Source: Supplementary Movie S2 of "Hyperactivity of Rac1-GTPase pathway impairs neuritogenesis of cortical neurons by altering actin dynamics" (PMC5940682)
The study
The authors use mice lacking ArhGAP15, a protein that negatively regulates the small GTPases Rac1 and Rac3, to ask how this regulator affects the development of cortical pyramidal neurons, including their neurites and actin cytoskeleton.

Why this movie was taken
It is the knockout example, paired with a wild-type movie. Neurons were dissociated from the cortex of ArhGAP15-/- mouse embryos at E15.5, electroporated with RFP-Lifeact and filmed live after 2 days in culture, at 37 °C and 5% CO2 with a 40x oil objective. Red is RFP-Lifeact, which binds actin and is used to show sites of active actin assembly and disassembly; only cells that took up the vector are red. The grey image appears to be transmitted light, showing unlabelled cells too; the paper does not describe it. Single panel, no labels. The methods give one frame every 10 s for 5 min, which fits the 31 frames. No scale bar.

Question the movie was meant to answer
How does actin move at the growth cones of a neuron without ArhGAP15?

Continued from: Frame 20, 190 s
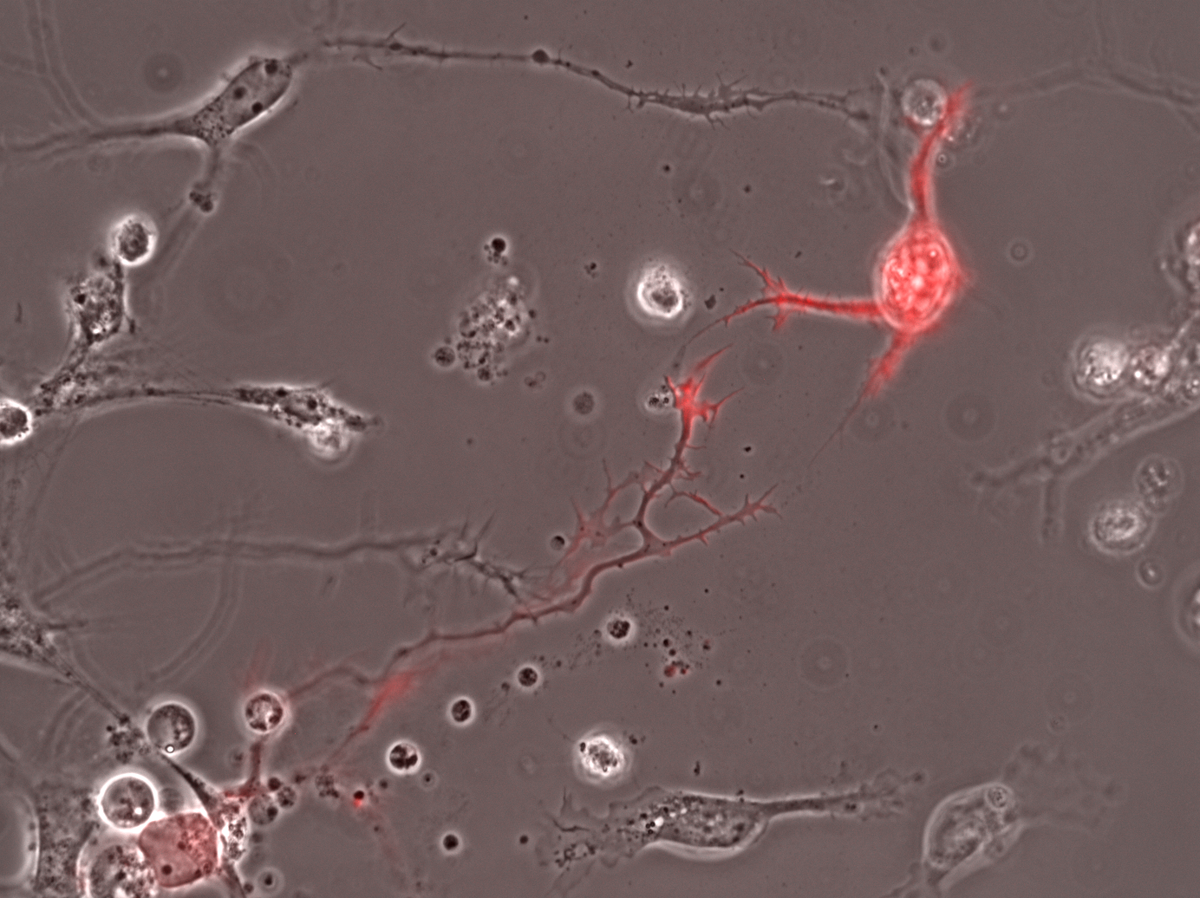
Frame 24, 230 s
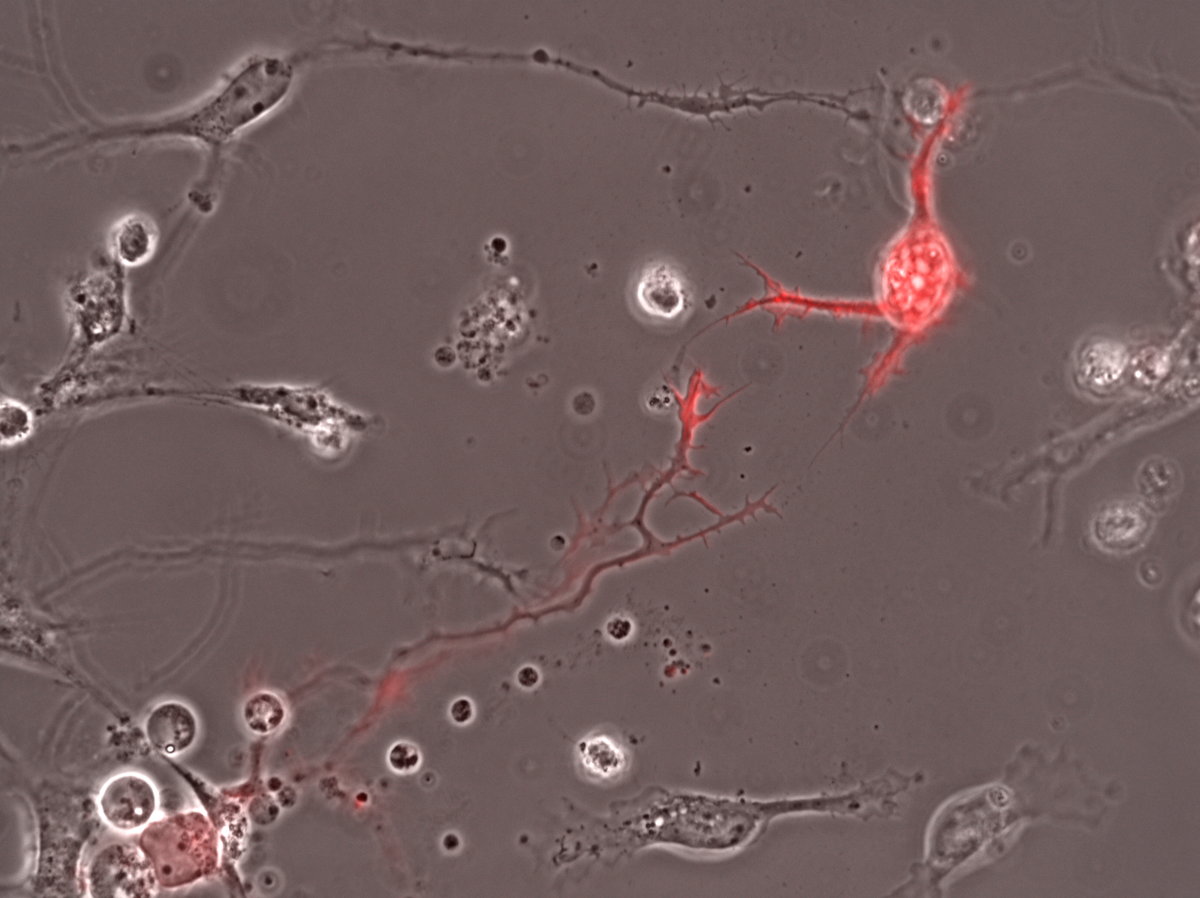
The main growth cone loses its front spike and gathers its actin into a thick column. The spike is thin at 200 s, nearly out of focus at 210 s and sharp again at 220 s with a kink at its root; because its tip lies in nearly the same place each time, it probably lifted and returned rather than being rebuilt. By 230 s it is gone, leaving a Lifeact-rich column with a small, spiky side branch. The kink may mean the bundle buckled as its root was pulled rearward, and its filaments were then lost or folded into the column.

The filopodium facing the labelled neuron behaves differently. Its tip hardly moves, as it has hardly moved since 80 s, while the arm at its base is absorbed and its stub disappears, so the filopodium becomes longer from its root. A held tip and a retreating root would put it under tension. The backward prong has gone by 200 s. The cleft beside the debris-side arm reopens, so the filling seen at 190 s was temporary. The neck still has not advanced, and the sister cone changes little.

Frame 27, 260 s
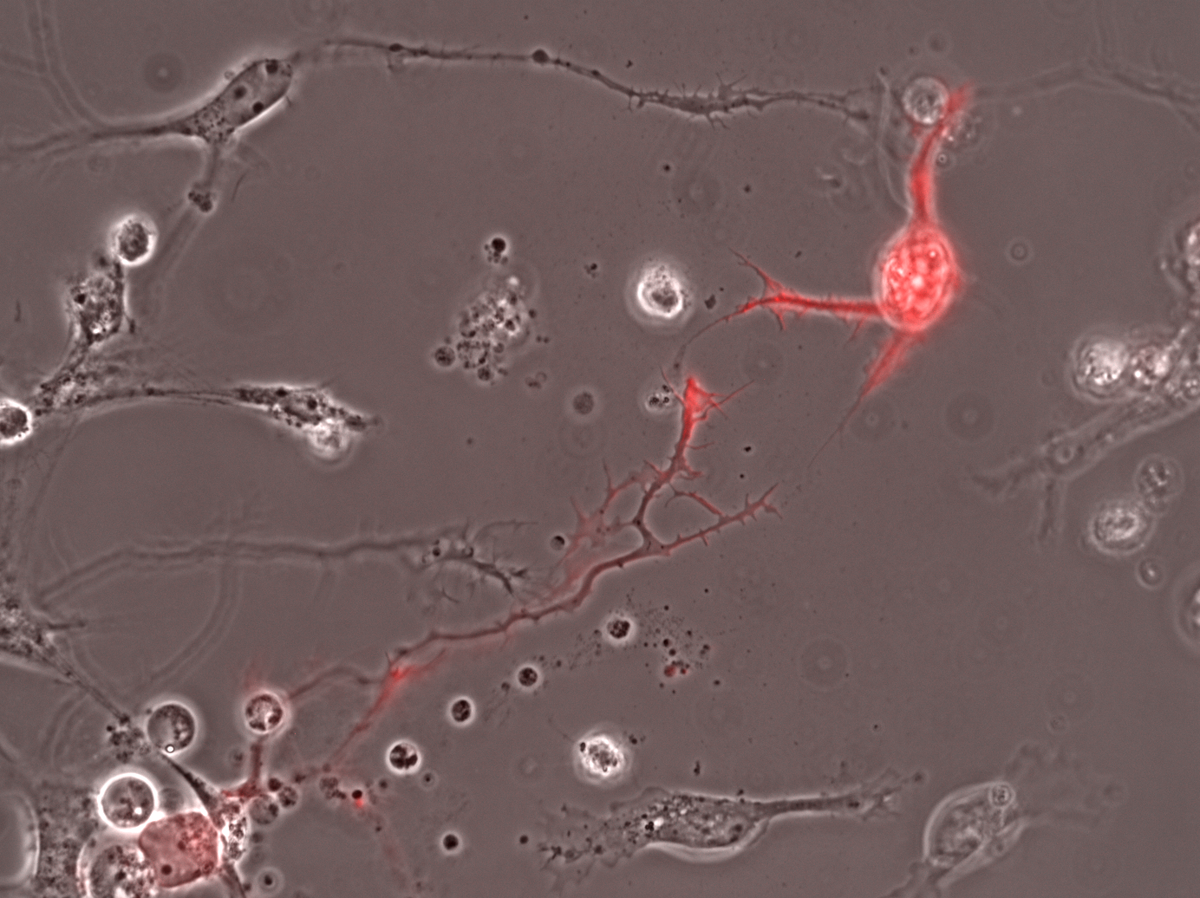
The main growth cone spreads a thin web where it had lost its arm. From 240 s the spiky side branch of the column broadens into a weakly Lifeact-positive sheet, which by 250-260 s reaches the filopodium facing the labelled neuron and crosses it with a fine prong. Branched actin probably extends this veil. The filopodium itself persists, its tip still in place, but its root thins to a curved thread. The column stays Lifeact-rich along its length, with a bright blunt head, and its tip slips back slightly, so this is reshaping without advance. The debris-side arm slims to a fine prong, and a side filopodium on the neck lengthens, showing that protrusion continues behind the head. The sister cone is largely unchanged.

Elsewhere, near the dimly labelled soma, a Lifeact-rich swelling on another process now shows filopodia and a forward arm beside the long neurite. It has moved away from that soma since 0 s by more than half the width of the bright soma. It could be an advancing growth cone or an actin wave, a growth-cone-like structure that travels along neurites in other neurons (PMC5741660).

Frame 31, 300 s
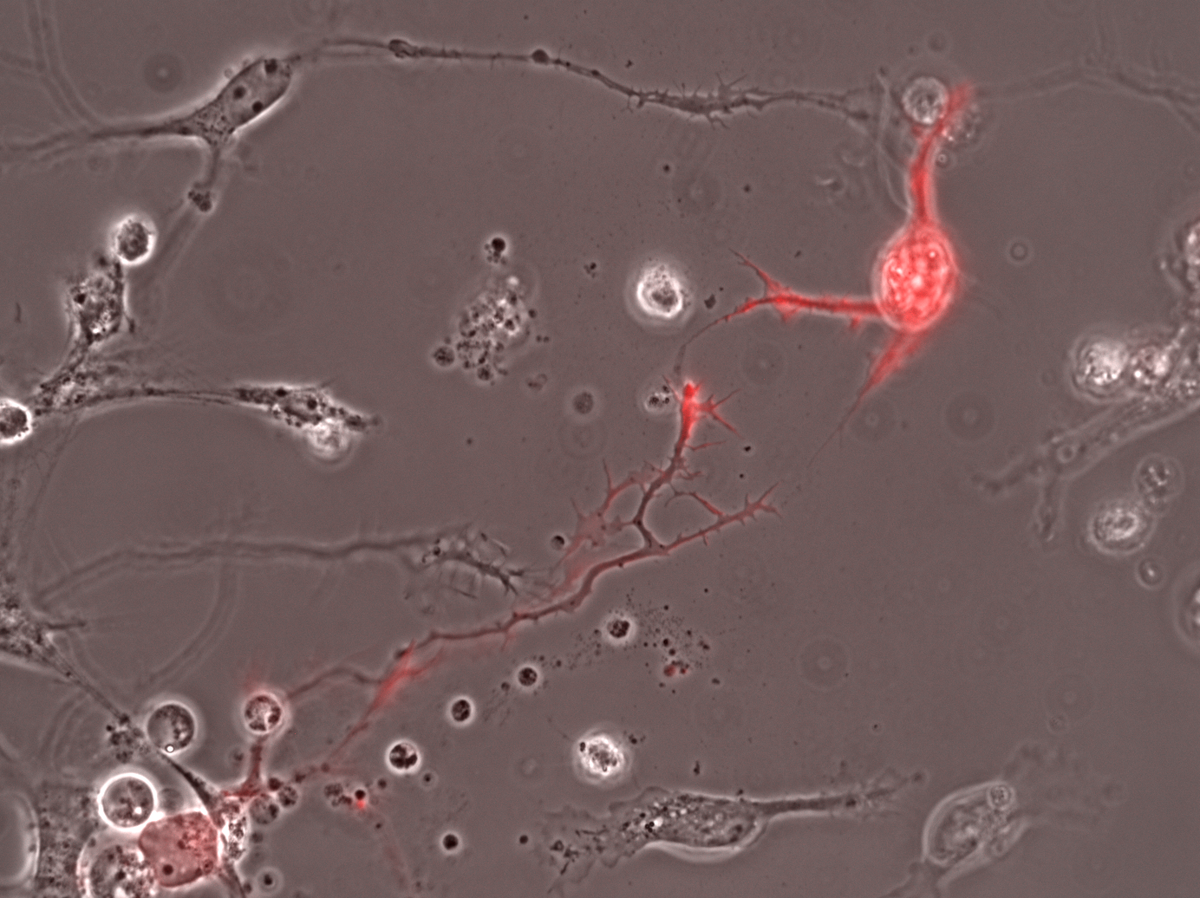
The main growth cone gives its longest-lasting filopodium a new root. At 270 s this filopodium, facing the labelled neuron, still has a thread and stub at its old base; by 280 s it springs instead from the corner of the web, and the old root shrinks to a nub. The web condenses into a Lifeact-positive arm that by 300 s carries two main prongs: this filopodium, whose tip has slipped back only slightly, and a second one, angled back along the shaft, that has about doubled in length since 260 s. Probably the web's actin linked to the held bundle as its old base disassembled. The arm lies where earlier ones formed, so the held tip may be what makes the site recur; local Rac activity is another possibility.

The head is compact and very Lifeact-rich, but the column behind it stays bright. The side filopodium on the neck lengthens further. The cone's tip loses a little ground and the sister cone changes little.

Over five minutes, this knockout cone remodels its actin within tens of seconds without net advance. Whether loss of ArhGAP15 makes that turnover abnormal needs the wild-type comparison and more cells.

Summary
A growth cone explores by assembling actin at its edge while filaments flow rearward and disassemble; Rac promotes the branched networks. This knockout cone stayed in place but repeatedly rebuilt its edge. It began as a fan of filopodia on a Lifeact-rich palm (0 s). Its arm consolidated (60 s) and split into prongs (80 s). One prong grew until 120 s, then swung, buckled and folded by 150 s. A thin filopodium swept backward from 150 to 180 s and was gone by 200 s. The front spike lengthened to the labelled neuron's fine process (80–110 s), drew back, thickened, bent, and was lost by 230 s. Through all this one filopodium kept its tip almost still from 80 to 300 s while its root was drawn back, webbed over and replaced. The front ended behind its 80–110 s reach, so turnover brought no advance. The sister cone on the same neurite changed little, which suggests local control, although one filopodium on its shaft grew, kinked and collapsed (80–170 s). Assembly, flow, adhesion, bundling and contraction are inferred from shape, because none was resolved directly.

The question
Actin at the main growth cone is continually redistributed without net forward movement. Filopodia extend, pivot, buckle and withdraw within 10–30 s, and spikes, webs and broad, Lifeact-rich forms replace one another. Late on, actin is concentrated in a column with a bright head and a newly rooted arm. Such remodelling is not universal here, since the sister cone is nearly static.

The movie answers the question partly. The frames at 80–110, 140–150, 170–200, 220–230 and 240–300 s show the remodelling best, but 10 s sampling and uniform labelling cannot separate assembly, disassembly, flow and sliding. Focus changes affect fine filopodia, and a dimming of all labelled cells at 190 s prevents comparing brightness across it. The paired wild-type movie shows tips that also reshape within tens of seconds, at least as fast as this cone by change in Lifeact-positive area. With one neuron per genotype filmed this way, nothing here can be attributed to loss of ArhGAP15.

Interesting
First, a Lifeact-rich swelling on a process near the dimly labelled soma moves away from that soma by more than half the width of the bright soma, and from 260 s shows filopodia beside the long neurite. It could be an actin wave, a growth-cone-like structure that travels along neurites in other neurons (PMC5741660), or a second growth cone following that neurite. Confidence in the displacement is fairly high, in its identity low. Confocal z-stacks over an hour would distinguish them.

Second, one filopodium tip holds its place for over three minutes while its root is rebuilt, and goes slack when the arm beside it buckles. A tip adhesion could anchor it and favour new arms at that site. The stillness is clear, its cause unknown. Imaging a tip adhesion protein such as paxillin with Lifeact, and cutting the tip with a laser, would test it.

Third, the front spike reaches a fine process of the brightly labelled neuron at 80–110 s, then backs away and is later lost. This could be contact-induced withdrawal, but confidence is low because depth is unresolved and other filopodia withdrew without such contact. Two-colour membrane labelling, with comparison to isolated cones, would test it.

